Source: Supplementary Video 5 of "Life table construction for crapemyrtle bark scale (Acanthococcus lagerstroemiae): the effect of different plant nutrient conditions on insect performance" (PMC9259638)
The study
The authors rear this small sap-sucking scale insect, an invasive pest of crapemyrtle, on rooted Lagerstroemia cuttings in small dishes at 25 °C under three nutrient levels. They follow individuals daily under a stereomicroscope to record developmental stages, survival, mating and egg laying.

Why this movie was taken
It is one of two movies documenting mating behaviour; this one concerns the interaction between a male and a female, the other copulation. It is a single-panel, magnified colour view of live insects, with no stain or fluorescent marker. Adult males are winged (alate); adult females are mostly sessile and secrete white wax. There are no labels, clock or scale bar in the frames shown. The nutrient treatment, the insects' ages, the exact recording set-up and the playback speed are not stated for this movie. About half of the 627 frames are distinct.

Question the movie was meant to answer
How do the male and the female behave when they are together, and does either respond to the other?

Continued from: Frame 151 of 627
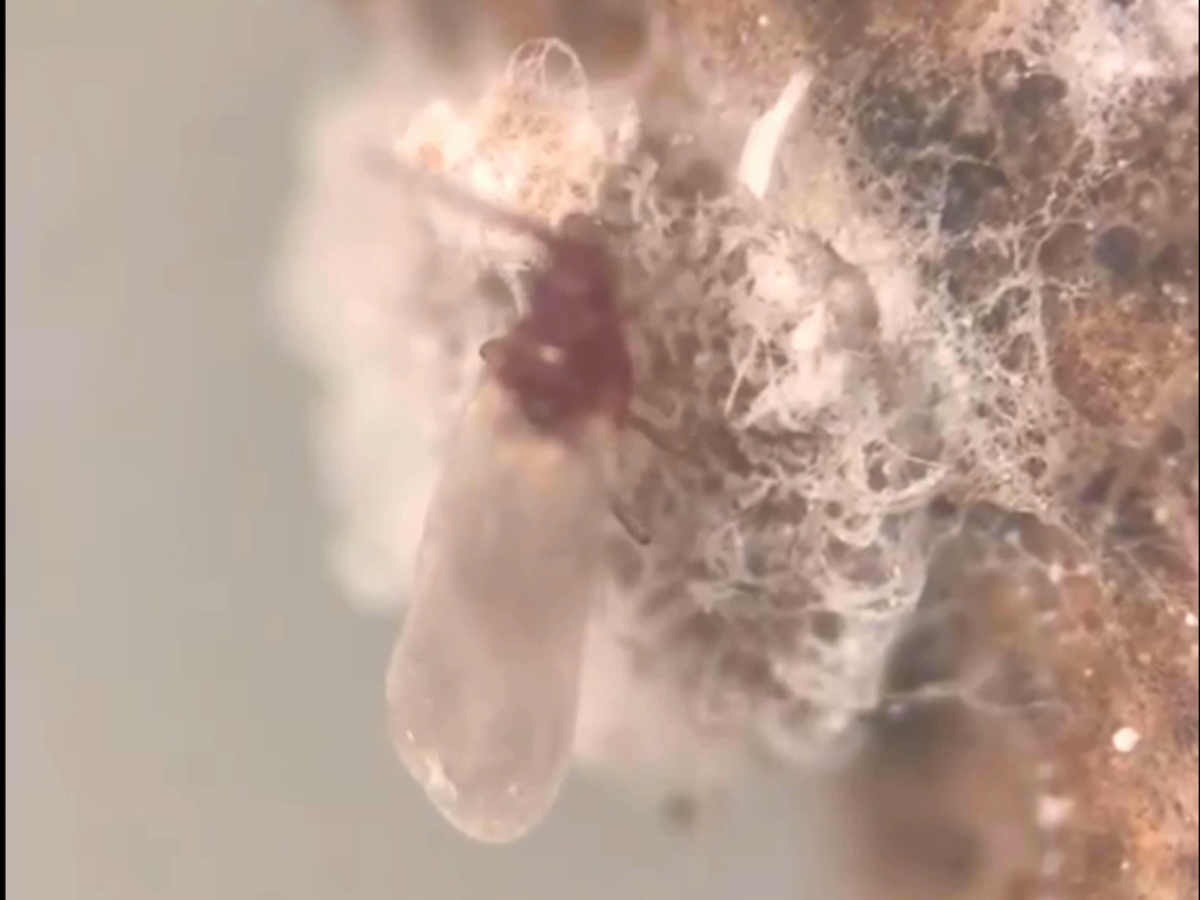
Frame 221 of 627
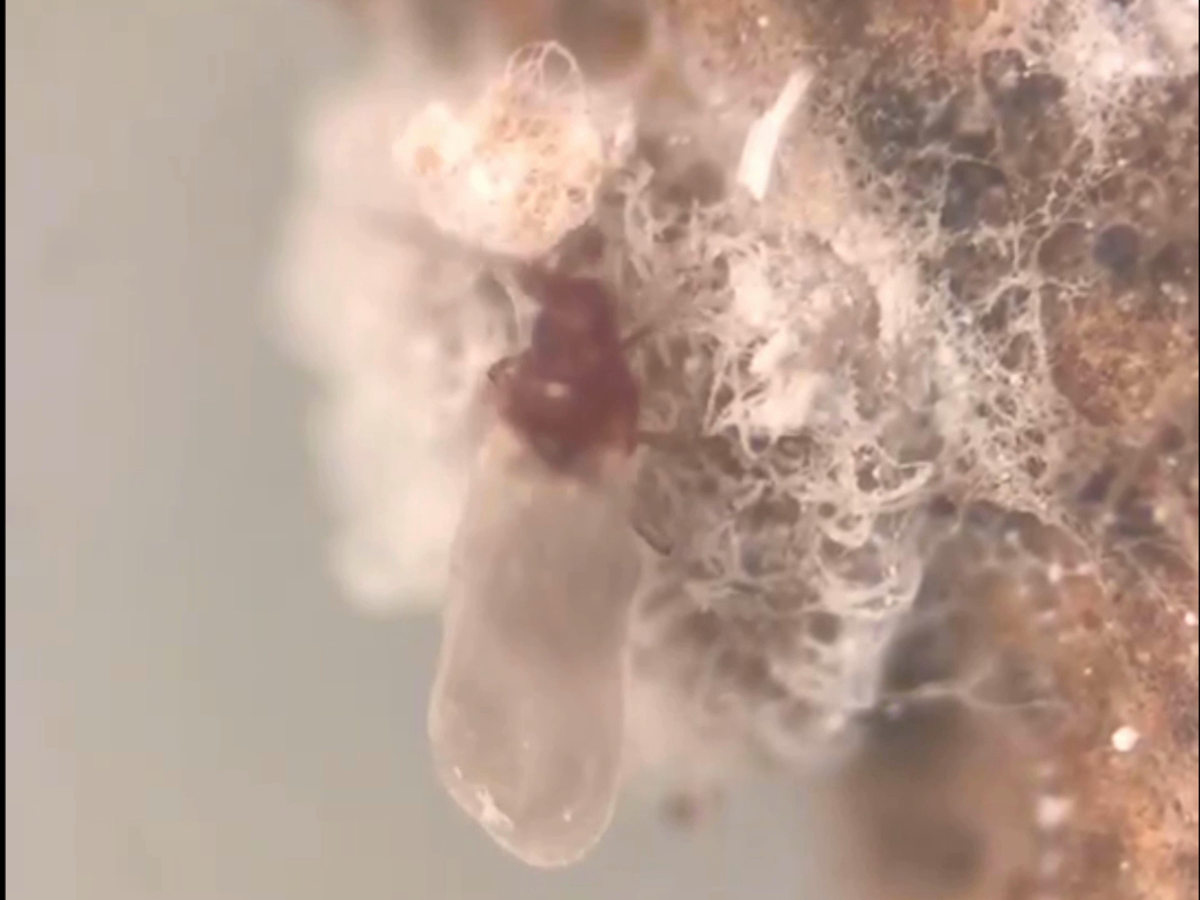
The female keeps pushing outward, and this is now her fastest movement. The dense white patch advances steadily for the whole interval, by more than a quarter of the male's thorax width, outward from the bark and toward her lower end. The purplish surface just below it moves the same way by less, while the rounded surface nearer the bark hardly shifts, as if her body swings out from a hinge on the bark side. Wax strands stretch and rearrange at the patch's advancing edge.

The male meanwhile rocks on his footing with little net travel, his wings swinging toward the bark, outward and back again, and then retreats from the wax tuft in one late step. His rear bark-side leg sways with him, so it is probably not firmly planted. His antenna stays extended and shifts repeatedly.

Her advance runs smoothly through his pauses, swings and reversals, and does not follow his steps. That makes dragging by his legs unlikely as its main cause and active extension of her abdomen the better reading. It is probably a response to him, although the movie has no stretch without a male to compare. No genital contact is resolved.

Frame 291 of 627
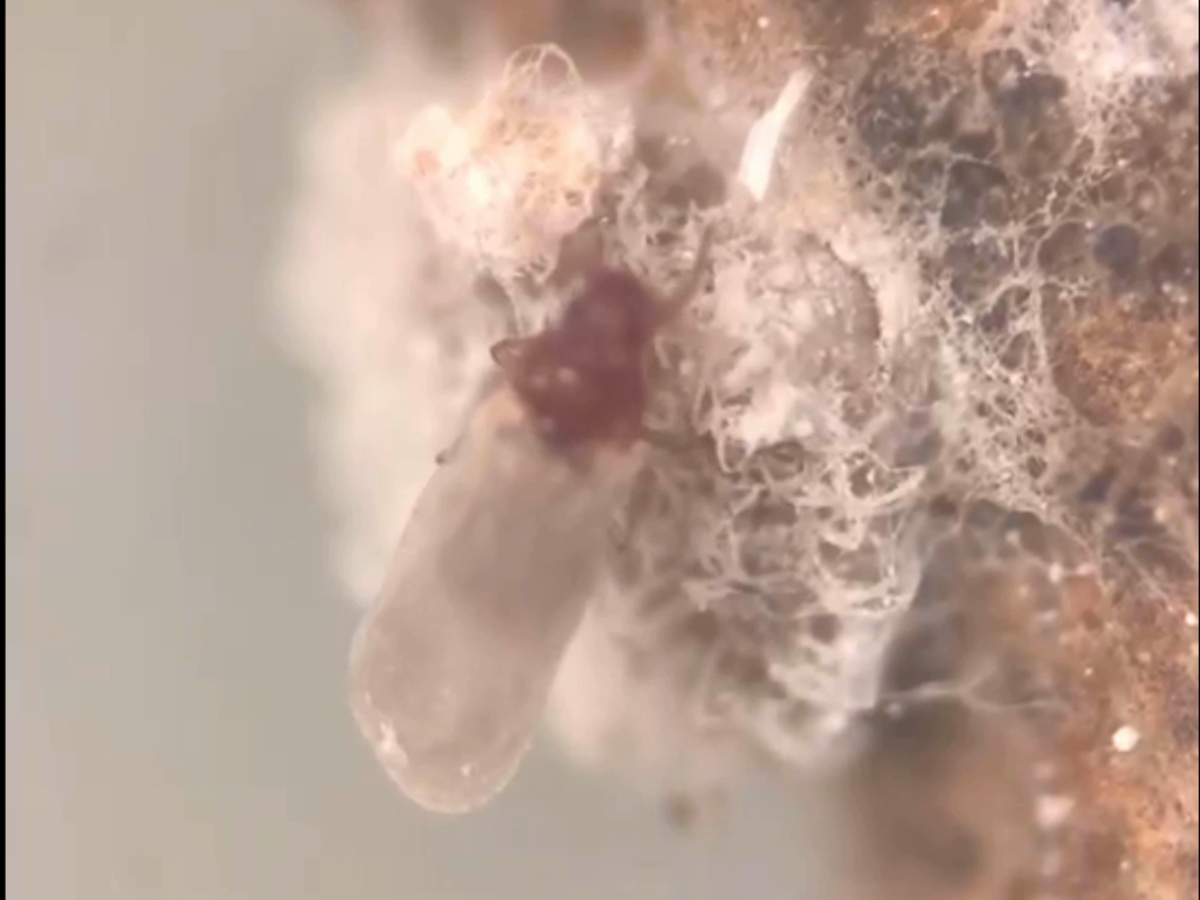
The female continues to extend, more slowly, and her body surface is coming into view. The dense white patch moves outward by about another sixth of the male's thorax width, and the wax over the rounded area behind it thins into a glistening, bumpy dome with faint folds, probably the cuticle of her abdomen with wax beads on it. A stubby white projection and a dark gap beside it separate from the wax at the advancing edge.

The male turns on the spot to face further into her cover. His wings first rock toward the bark, then swing outward in uneven steps with one partial reversal, and the largest turn comes last. His thorax travels little, so his legs are pivoting him rather than carrying him forward. A rear leg emerges on his outer side. A thin process from his front end, an antenna or a foreleg, blurs on the bark side early on and by the end reaches up beside the emerging dome, which would bring it close to her body.

His rear points away from her, so a copulatory approach looks unlikely at this moment, and no genital contact is visible.

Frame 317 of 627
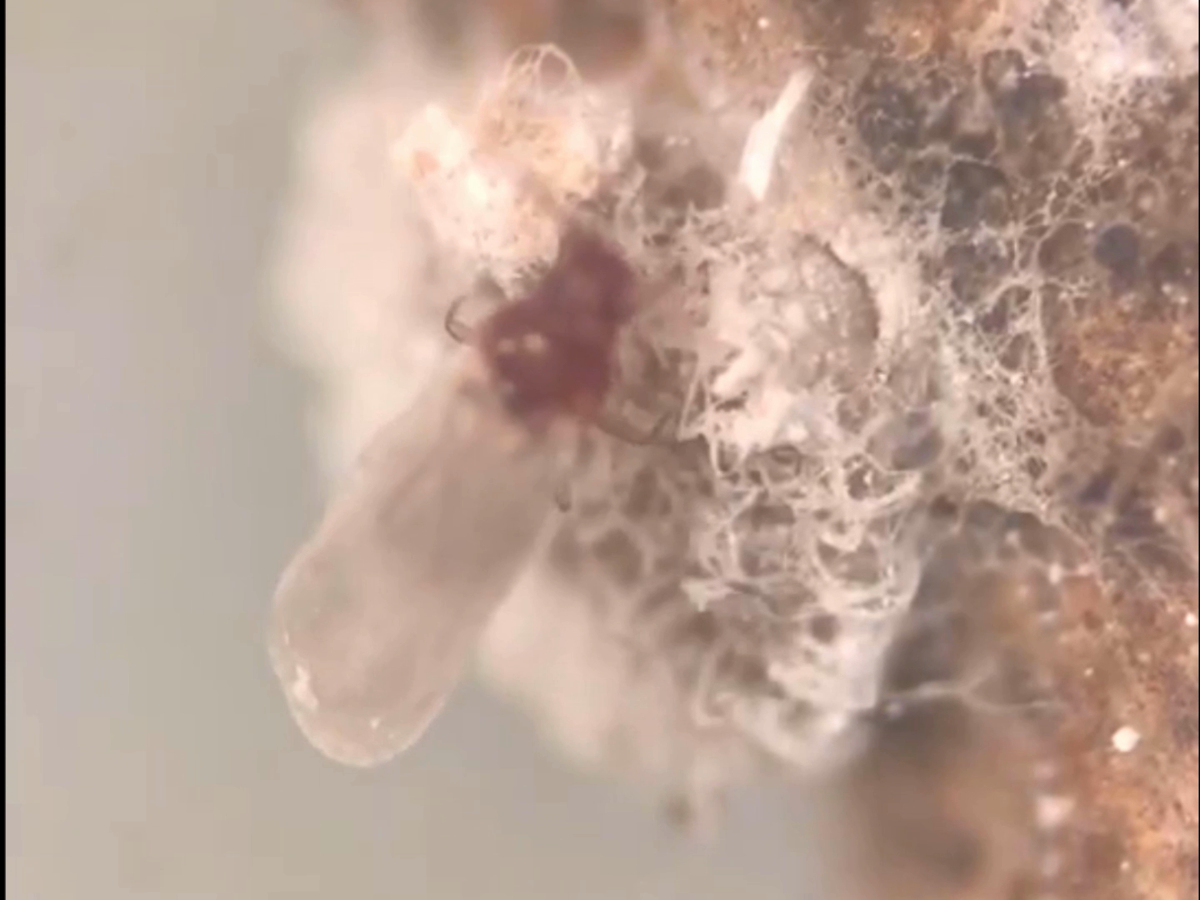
The male keeps pivoting about his head, swinging his rear outward and further from the female's main mass, while she goes on easing outward beside him. He barely shifts at first, makes one quick turn, creeps a little further, then holds. His head stays near the tuft while his thorax and wings move away from the bark, so this is neither a full retreat nor an abdomen-first approach.

His legs show how he probably does it. The outer leg near his wing base is drawn in just before the turn and then reaches out as a bent loop, as in a step to a new hold. The bark-side leg stretches across to the lower edge of the dense white patch, where its tip ends among straight wax strands, probably as an anchor.

The patch advances through both his turn and his pause, so her own extension rather than his leg best explains why the strands at its edge stay taut. The process beside the patch is lost early, hidden or withdrawn, and the tuft reshapes late next to his head, most simply because he pushes it. No genital contact is visible.

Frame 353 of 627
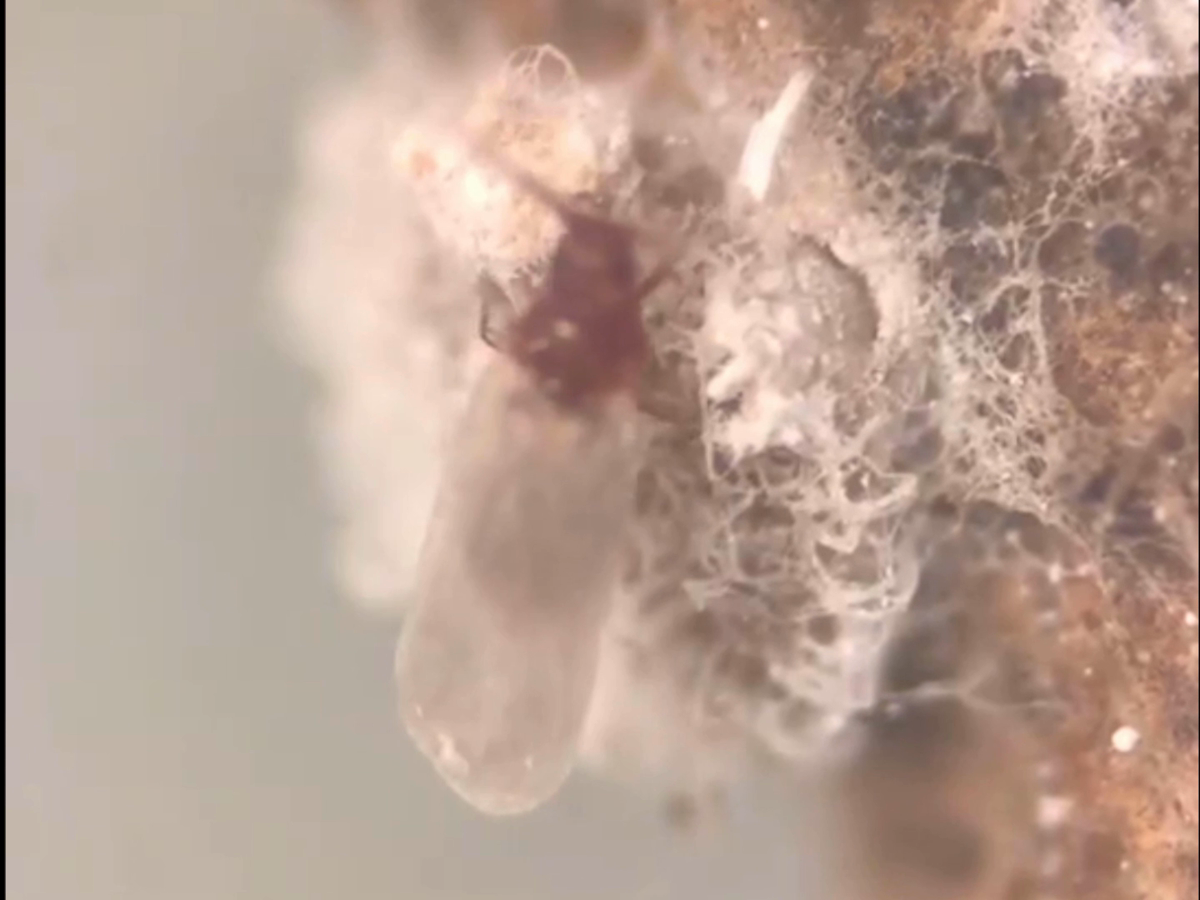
The male undoes most of his outward turn, pivoting so that his rear swings back toward the bark and the female. He first steps up against the tuft; his wings, with the darker shape beneath them that is probably his abdomen, then swing gradually, pause with a slight reversal, and turn fastest at the end. This is another local reorientation rather than a departure, and the reversal again fits searching or shifting footing better than a directed mating approach.

A long process now crosses the tuft from his head, and a shorter one angles toward the dense white patch. They may be his two antennae spread to sample her, though the shorter could be a foreleg.

The female's extension is slowing: the patch and the dome behind it move out only a little more. The bark-side leg draws back toward his body, and the straight strands at the patch slacken and rearrange, so that leg may have held some of them. The patch does not spring back when the leg lets go, however, as it would if he had been pulling it out. Genital contact is not visible.

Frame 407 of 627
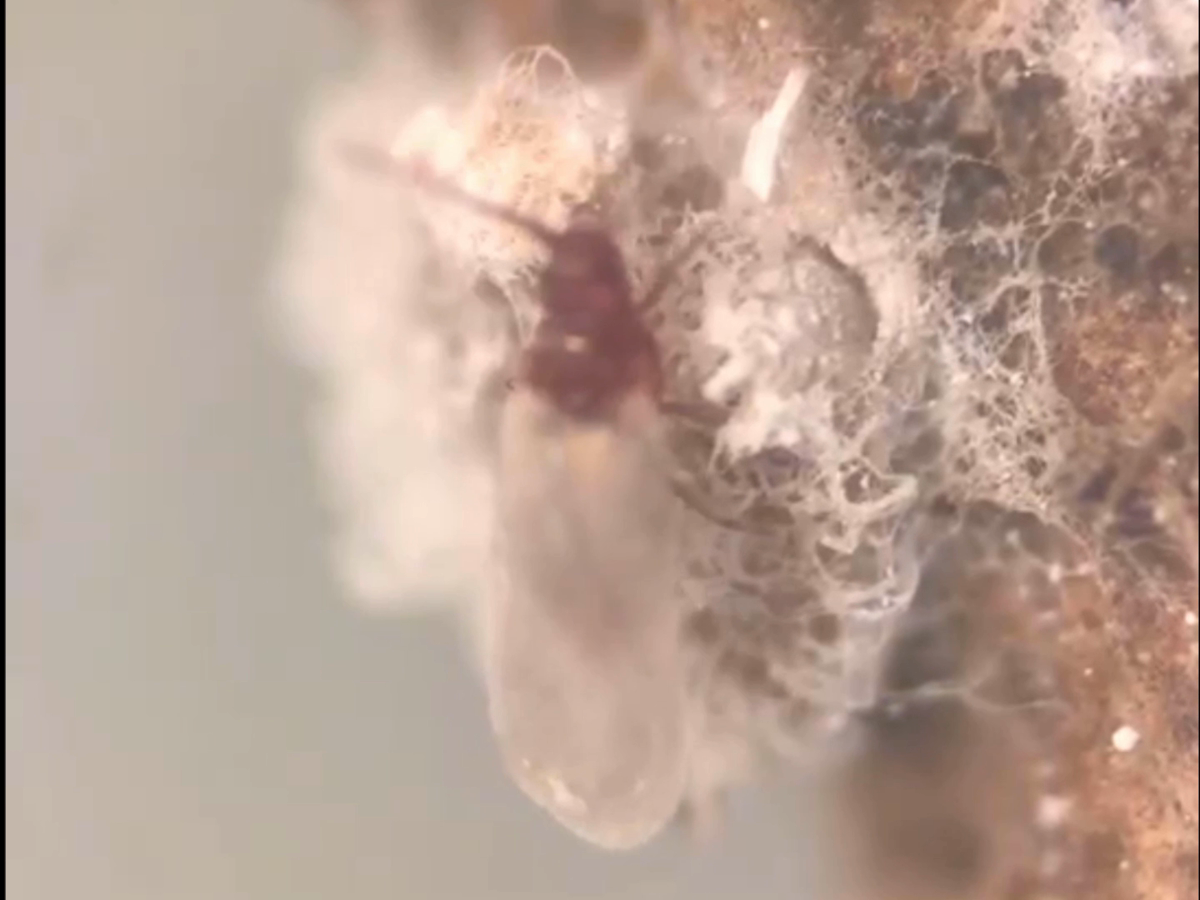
The female has almost finished extending and now holds her body end out of the felt. The dense white patch and the dome behind it barely advance any further, and a purplish area below the patch, probably bare body surface, lies exposed.

The male continues to swing his rear toward the bark and toward her, now backing slightly as he turns. His wings swing in uneven steps, with a brief reversal midway, while his head draws back a little from the tuft. The turn brings his abdomen, probably the darker tapering shape under the wings, closer to her, but it stays in line with them, with no bending or probing.

His footing changes with the turn. The bent outer leg drops from view, then a hind leg emerges on the bark side, curves and straightens into the open felt, probably a new brace. Three legs now seem to spread on that side, the foremost arising from the thorax, so the short process near the patch is more likely a foreleg than an antenna. The antenna late in the interval reaches across the tuft to the outer wax, consistent with sampling. Genital contact is not visible.

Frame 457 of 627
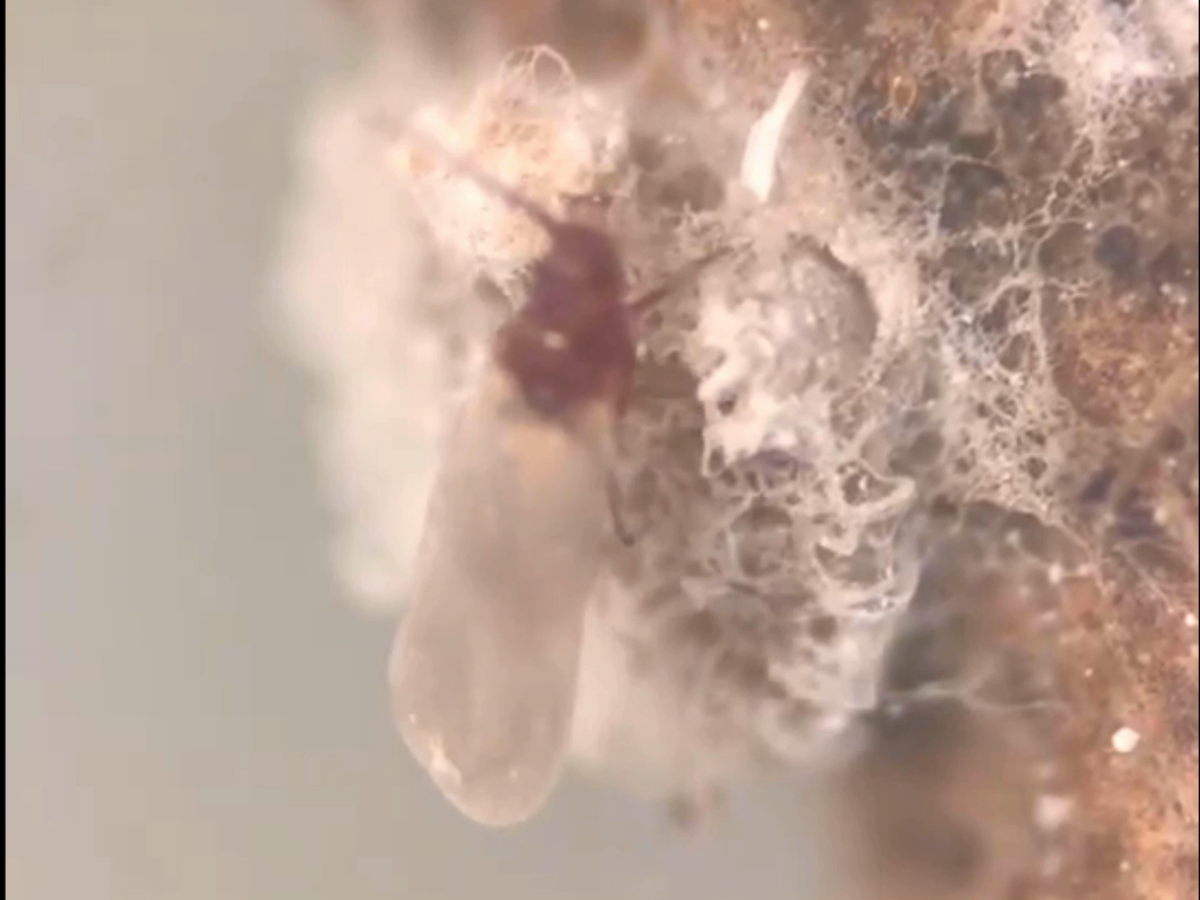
The male reverses his turn again, pivoting about his head so that his rear swings outward, away from the bark and from the female's extended body end. His wings drift slowly at first, then turn fastest at the end, while his thorax follows a short way and his head stays beside the tuft. This undoes the approach of his abdomen to her. Repeated swings about one spot fit searching or adjusting grip better than progress toward copulation.

His bark-side hind leg, stretched into the felt before, draws in until almost hidden, then reappears bent close to his body, so it was only a temporary brace. His foreleg reaches more clearly to the upper edge of the dense white patch, probably giving him a new hold, and an antenna still lies across the tuft.

She keeps her body end out and adds only a slight further advance. A dark pit beside the stubby white projection opens more clearly at its near edge, partly because wax and his leg clear from it. It could be her anal or genital region, but wax covers too much to tell. No genital contact is visible.

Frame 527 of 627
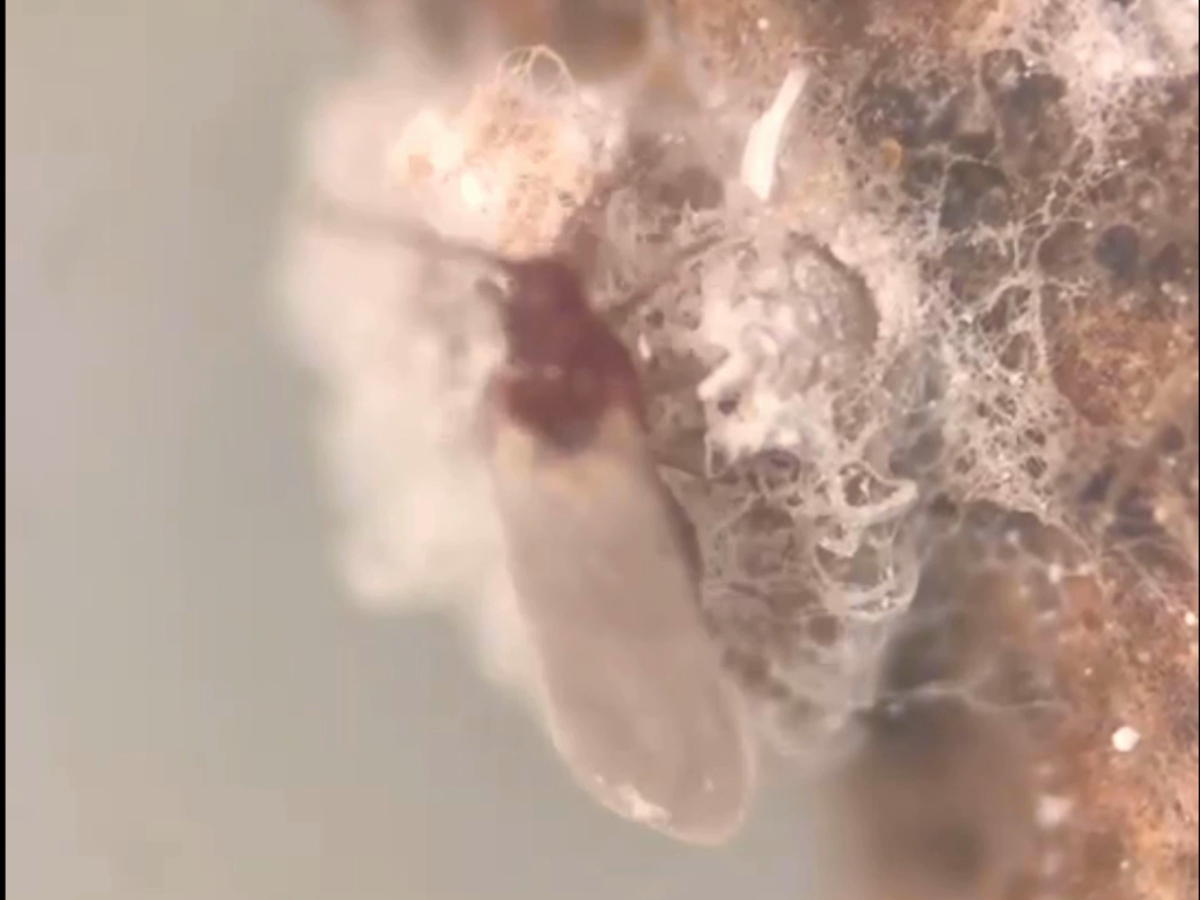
The male exposes his abdomen while the female is at her furthest extension, then pivots his rear back toward her. As he completes the outward swing, a dark, segmented, tapering abdomen emerges from under the wing edge on the bark side, while the tip of the bent hind leg beside it stays almost in place in the felt, acting as a brace. The abdomen lies nearly parallel to the wing margin, so a roll of his body is the simpler explanation, but a sideways bend toward her, as in genital probing, is possible. Its tip reaches no visible opening, and the exposure is brief: it slips mostly back under the wings as he reverses.

He then lingers with small shifts before making one fast turn late, with his head drawing back from the tuft and his antenna now lying below it, across her outer wax. The hind leg repositions during this sequence. The abdomen's dark edge shows again, closer to the felt, but genital contact is not resolved.

She stops advancing early in the interval and then eases back very slightly, still with her body end well out of the felt.

